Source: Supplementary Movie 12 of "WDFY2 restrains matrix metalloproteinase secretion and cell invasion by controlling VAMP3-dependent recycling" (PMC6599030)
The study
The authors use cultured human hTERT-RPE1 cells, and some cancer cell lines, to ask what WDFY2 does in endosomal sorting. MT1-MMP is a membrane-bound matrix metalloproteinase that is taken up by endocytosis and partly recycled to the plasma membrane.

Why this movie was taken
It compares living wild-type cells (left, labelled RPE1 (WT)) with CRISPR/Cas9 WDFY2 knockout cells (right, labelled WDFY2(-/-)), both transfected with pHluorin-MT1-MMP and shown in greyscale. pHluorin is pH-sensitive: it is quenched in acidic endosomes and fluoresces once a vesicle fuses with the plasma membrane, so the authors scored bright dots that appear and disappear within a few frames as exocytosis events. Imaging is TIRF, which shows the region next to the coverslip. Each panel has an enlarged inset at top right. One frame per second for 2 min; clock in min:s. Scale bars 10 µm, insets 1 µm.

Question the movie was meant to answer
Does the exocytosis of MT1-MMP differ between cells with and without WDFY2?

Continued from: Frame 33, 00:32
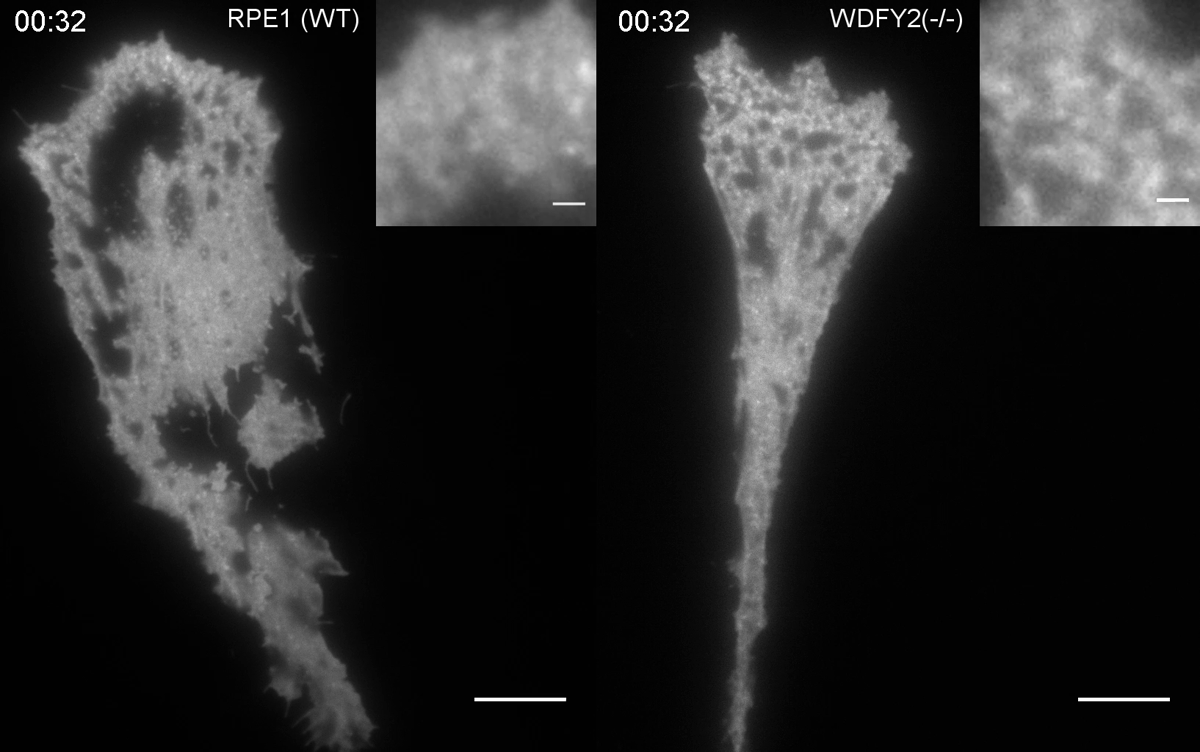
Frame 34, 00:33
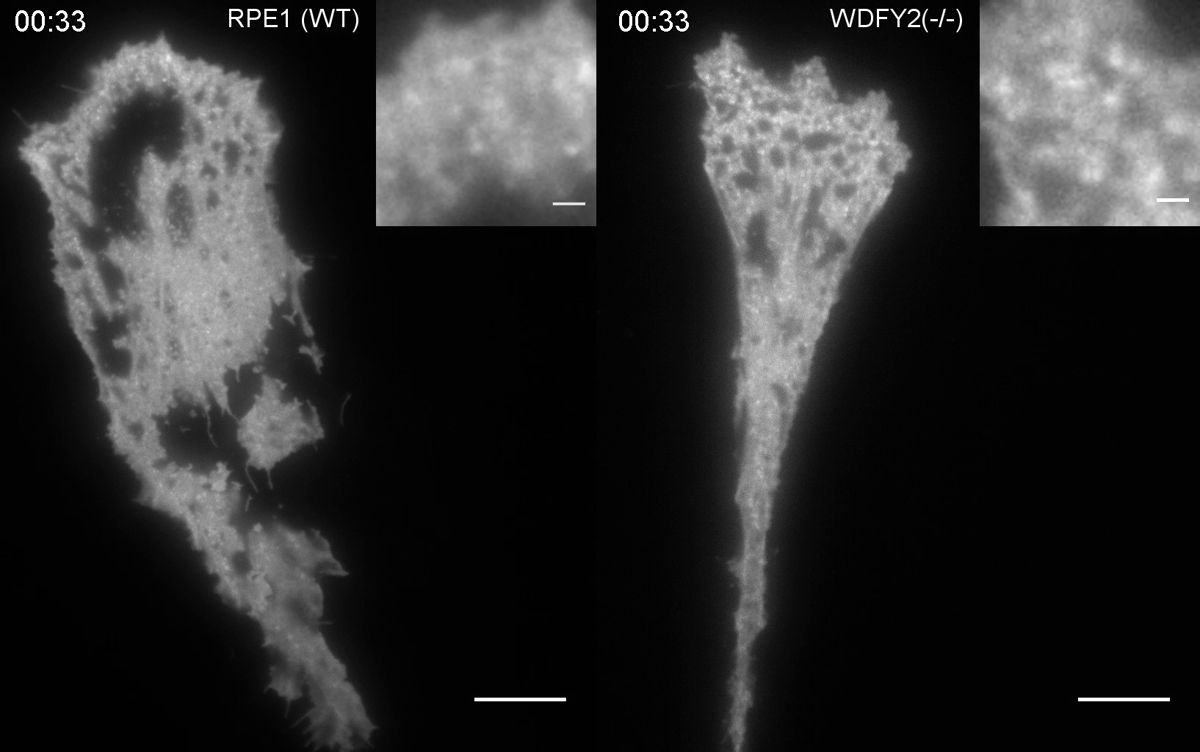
Both cells recover the contrast of their punctate MT1-MMP pattern together in this second, as each footprint brightens by about 5 to 6%. Many separate carriers are unlikely to open in step across two unconnected cells. The relative sharpness of the pattern hardly changes, so the shared softening at 00:32 was a dip in illumination that has now reversed.

The two spots on the front rim of the wild-type cell's large gap stand out again, so they are lasting MT1-MMP clusters or coated structures that were only dimmed. The central-sheet dot of 00:31 does not come back with them. That difference strengthens the case that it was a fusion whose protein has spread.

The knockout cell's inset regains many rounded bright patches at once, without one isolated flare. The wild-type gaps, fibres and isolated patch hold their shape, so the ventral membrane stays attached. I would score no new exocytosis in either cell here, and this second shows nothing about WDFY2.

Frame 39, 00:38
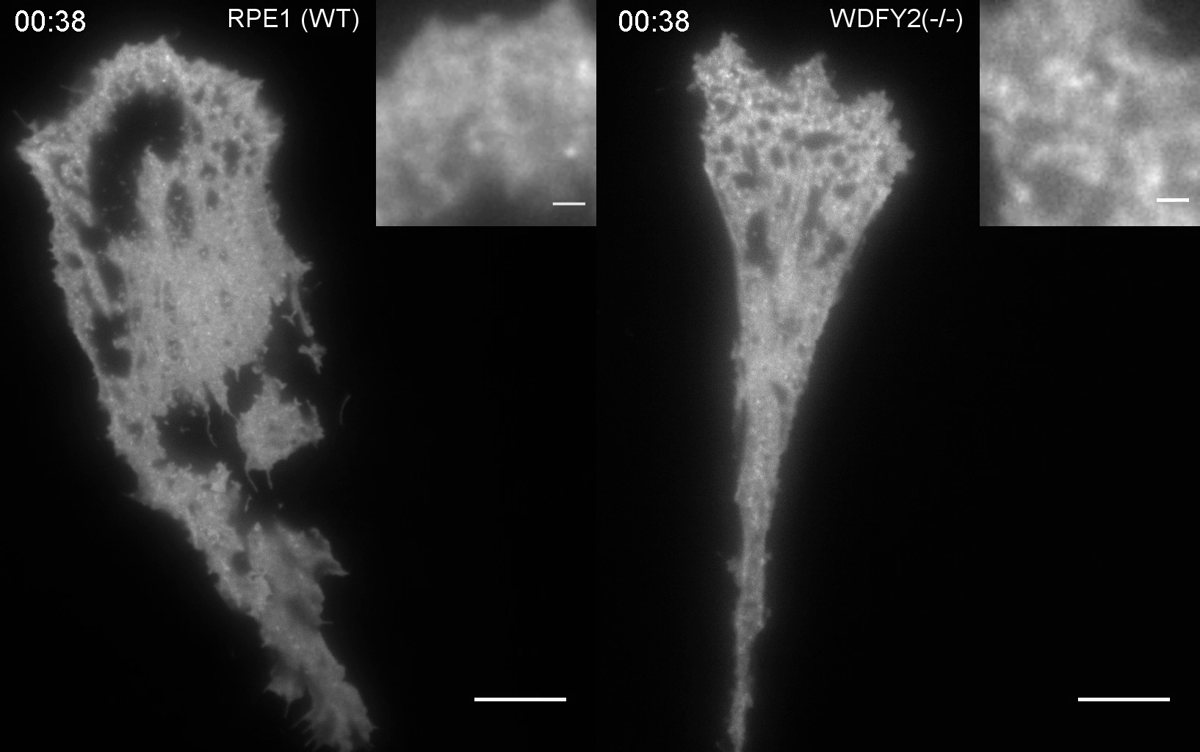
The wild-type cell shows another probable MT1-MMP fusion: in the central sheet a dot lights up at 00:35 and is gone at 00:36, too brief and local for the shared brightness changes of the preceding seconds. Its lasting sites behave differently. The spot on the front rim of the large gap that appeared at 00:13 strengthens from 00:34 to 00:38, and the second site, about 3 µm along the rim, holds its level. One carrier releasing its load would not hold signal for over 20 seconds, so a cluster or coated structure still fits best. Repeated fusions at one site could also do this, but I see no separate flashes there.

The knockout cell strengthens a similar lasting site: near one corner of its inset, the spot present since 00:16 condenses further within a bright streak and is clearer at 00:38. Gradual condensation from signal already there suggests local gathering or membrane settling rather than a pore opening. Nearby mesh reshapes into a curved band as before, and both footprints hold. The wild-type flash alone says nothing about the effect of WDFY2.

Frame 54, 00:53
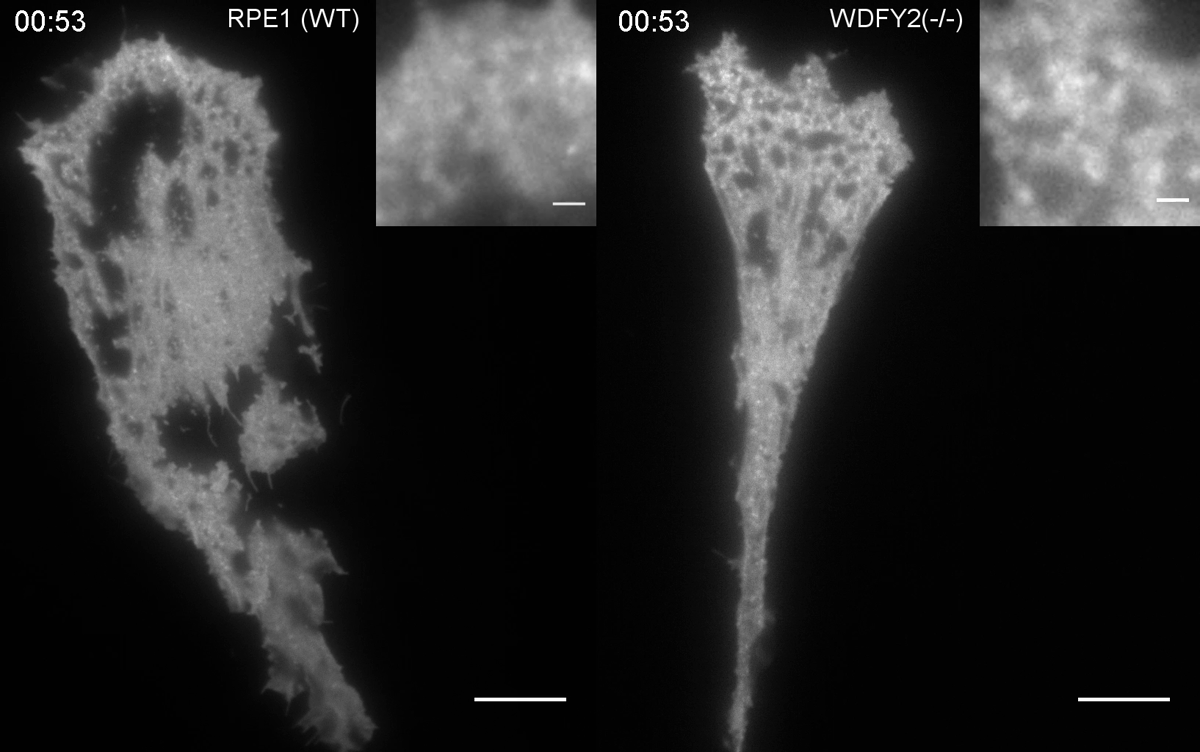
Both cells give brief MT1-MMP delivery candidates in this stretch. In the knockout inset, a dot flares at 00:41 and is gone a second later, standing out from the mesh for only one frame. In the wild-type cell, a dot beside the front-left rim of the large gap is clear at 00:48 and gone within a few seconds, and at 00:53 another has just appeared at the rear-left of the central sheet. Dots this short fit carriers opening and their protein spreading, although in the knockout cell the shifting mesh makes false flashes easier.

The wild-type cell loses one of its two gathering sites on the gap's front rim: the one that built up from 00:20 has faded into the membrane by about 00:42, as a dispersing or internalised cluster would. The other, present since 00:13, stays.

The wild-type edge keeps turning over. Faint membrane slivers appear outside the front-left margin, probably a ruffle or filopodium brushing the TIRF field. The knockout cell shows a fine spike at its broad end and another beside its tail, probably actin-driven. Its mesh breaks into more rounded patches while the larger gaps persist. A difference in delivery remains unshown.

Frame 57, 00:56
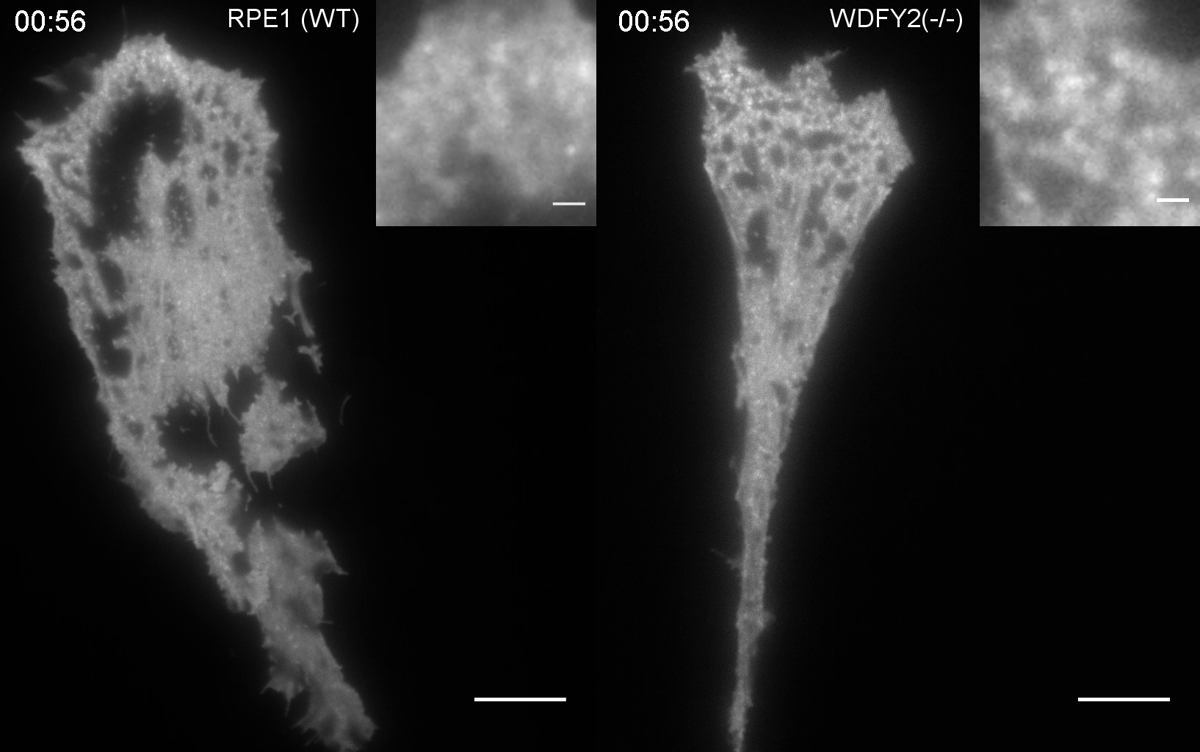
The wild-type cell finishes a probable MT1-MMP fusion: the dot that lit up at 00:53 at the rear-left of the central sheet is weaker at 00:54 and no longer stands out by 00:55. A one-second rise with a slightly slower fall fits protein spreading from an opened carrier.

The spot on the front rim of the large gap persists through 00:56, so it has lasted more than 40 seconds and behaves as a cluster or coated structure whose signal fluctuates. Nearby, the gap reaches further into the lit sheet, which fits ventral membrane lifting slightly from the coverslip.

The knockout cell gives only a weak candidate. Near the upper middle of its inset, a patch looks brighter and more compact at 00:54 to 00:56, but it was already strong for several seconds before a dip at 00:53. The whole mesh also sharpens over these seconds, so its return fits a focus or height change at a lasting site better than a carrier opening. The genotypes remain unseparated.

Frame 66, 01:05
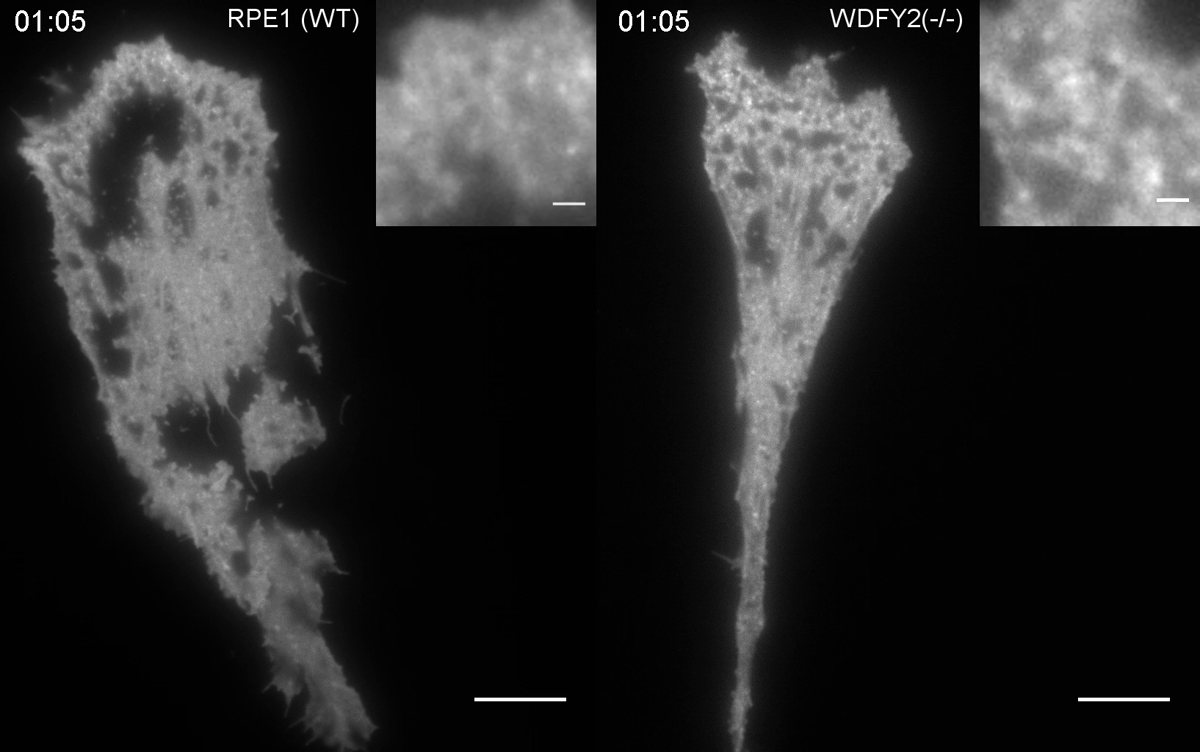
The wild-type cell brings a thin process into contact range of the coverslip along its side, just ahead of the large notch. It is absent at 00:56, about 4 µm long at 00:58, and then holds nearly the same length to 01:05. Filopodia usually grow by actin polymerisation at roughly 0.1 to 0.2 µm per second, so this one more likely swung down into the TIRF field than grew out in two seconds. A similar faint process showed at this margin between about 00:22 and 00:32, which supports that reading. Its MT1-MMP signal therefore probably reports surface protein carried on the process, not new exocytosis. Meanwhile the membrane sliver outside the front-left margin weakens, as a ruffle lifting away would.

The wild-type cell also gives a clear delivery candidate: at 00:57 a dot flares on the left rim of the large gap, is dim by 00:58 and then is gone. The lasting spot on the gap's front rim stays.

In the knockout cell, a weaker dot lasts about two seconds at 01:02 near the front, and at 01:05 two more dots have just lit within the broad end. Their fate is not yet visible, and the mesh around them shifts. A few brief dots in each cell do not yet set the genotypes apart.

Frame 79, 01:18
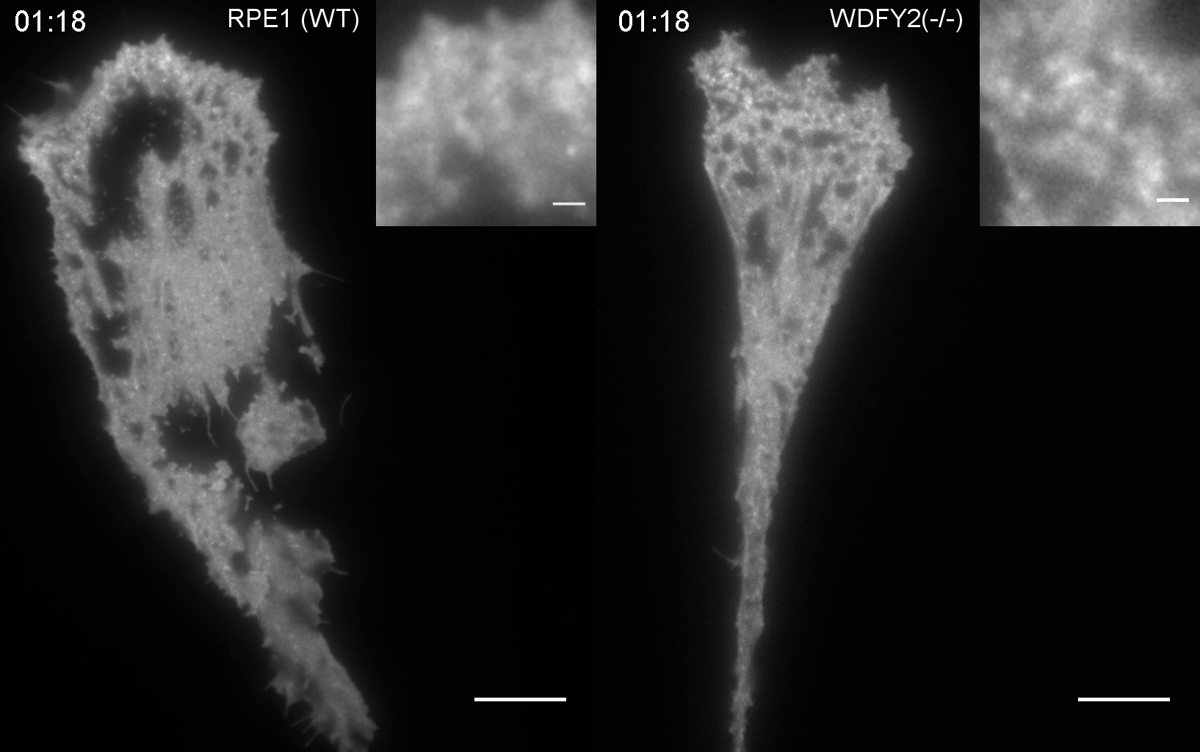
The knockout cell gives its busiest run of MT1-MMP delivery candidates so far. The dots that lit at 01:05 in the broad end fade within about three seconds, and new ones flash at 01:07 beside a dark gap, at 01:13 between two gaps, and at 01:15 where the body narrows into the tail. The 01:13 dot is the clearest: about 30% above its surroundings, absent before, and gone a second later. The 01:15 dot lies in smooth membrane away from the mesh and fades over two to three seconds. Both fit a pore opening and protein spreading, and the second is hard to blame on remodelling.

In the knockout inset, by contrast, a small spot builds up from 01:05 to about 01:11 and is still there at 01:18, and a larger patch that was already lit peaks around 01:13. These slower changes suggest local gathering or a height change.

The wild-type cell keeps its spot on the gap's front rim, and at 01:18 a dot has just lit at the rear-left of the central sheet. Its front edge becomes more ragged and a thin process sharpens outside the front-left margin, probably from actin-driven movement. A run in one cell over 13 seconds could be chance, so it does not establish a difference in rate.

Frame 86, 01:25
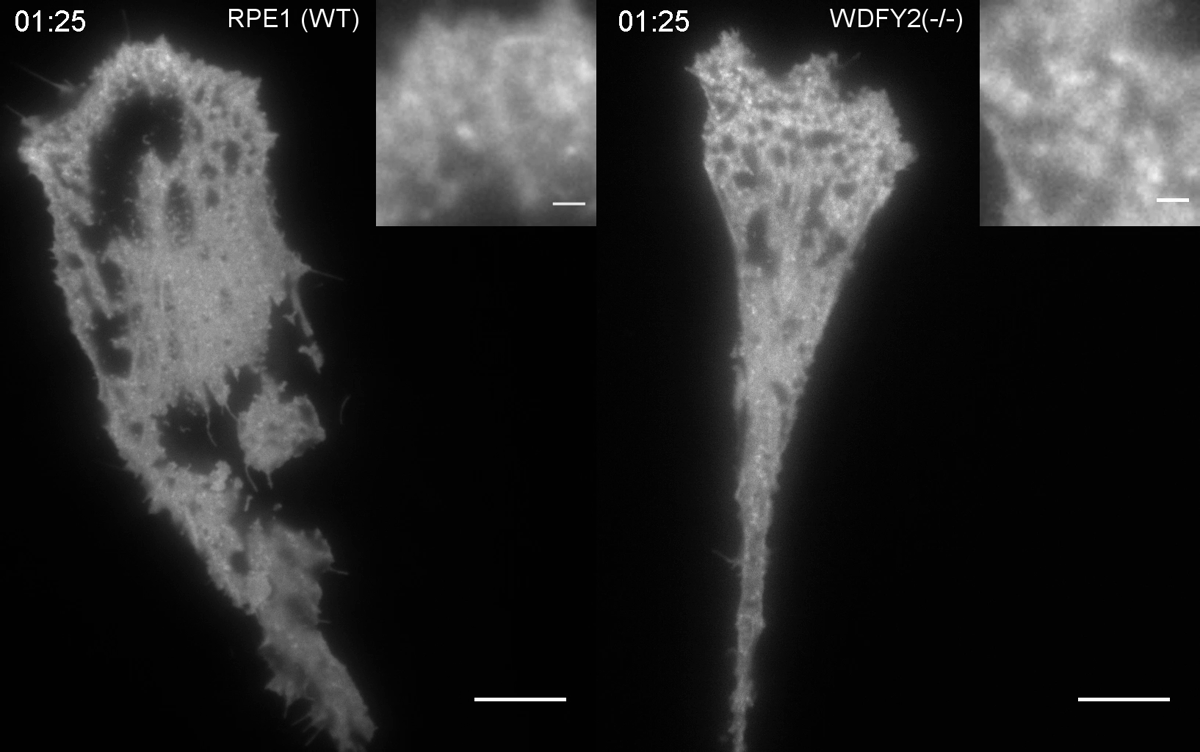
The wild-type cell builds a new MT1-MMP site just in front of the large gap. In its inset the spot emerges around 01:17 to 01:18 and brightens steadily, becoming distinct by about 01:20 to 01:22 and stronger still at 01:25. A rise spread over several seconds fits protein gathering in a cluster or coated structure better than one pore opening, and it lies within about half a micrometre of the site that held MT1-MMP earlier, from about 00:20 to 00:40. The dot of 01:18 at the rear-left of the central sheet, by contrast, is gone at 01:19, as a fusion would be. A curved band also appears behind the front margin from about 01:22, more likely a membrane fold or ruffle nearing the coverslip than point-like fusion.

The knockout cell gives another brief candidate: in its inset, a dot flares at 01:20 and fades within about two seconds, although the mesh around it also shifts. The cell pushes out a small rounded lobe at one corner of its broad end, probably by local actin-driven protrusion. In its inset a thin lit rim now borders one dark gap, and another dark area deepens, consistent with continued membrane remodelling. Relative delivery rates remain unresolved.

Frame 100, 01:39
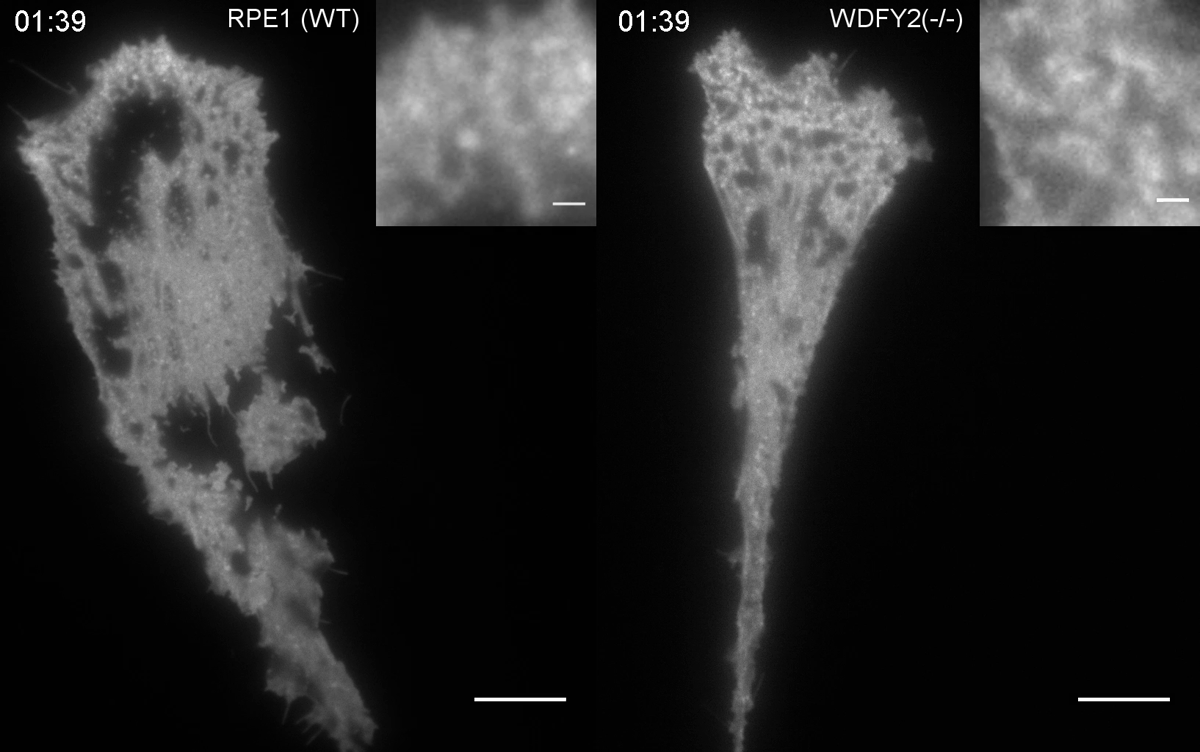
The wild-type cell gives its densest run of brief MT1-MMP delivery candidates. Dots flash for about a second at 01:28 beside the front-left rim of the large gap, at 01:29 on the isolated patch and at 01:37 in the central sheet, close to where one flashed at 00:35. Another, between the large gap and the smaller gaps beside it, lights at 01:35 and fades over two to three seconds. Such dots, scattered and out of step, fit separate carriers opening. A broader brightening in its inset around 01:36 could be a fusion or membrane touching down. The spot in front of the large gap, in contrast, holds and slowly strengthens through 01:39, as a cluster or coated structure would.

The knockout cell extends the corner of its broad end where a small lobe formed earlier. Its edge advances about 1.4 µm from 01:25 to 01:39, roughly 0.1 µm per second, and a dim, thin sheet fills in beside it from about 01:34. That speed fits actin-driven lamellipodial protrusion. The sheet is probably dim because it sits slightly above the coverslip, or carries less MT1-MMP, and its broad signal reports surface protein on new protrusion rather than a carrier opening. The mesh in its inset reshapes into winding ridges with no clear flash. Runs now seen in both cells warn against judging rate from a short stretch.

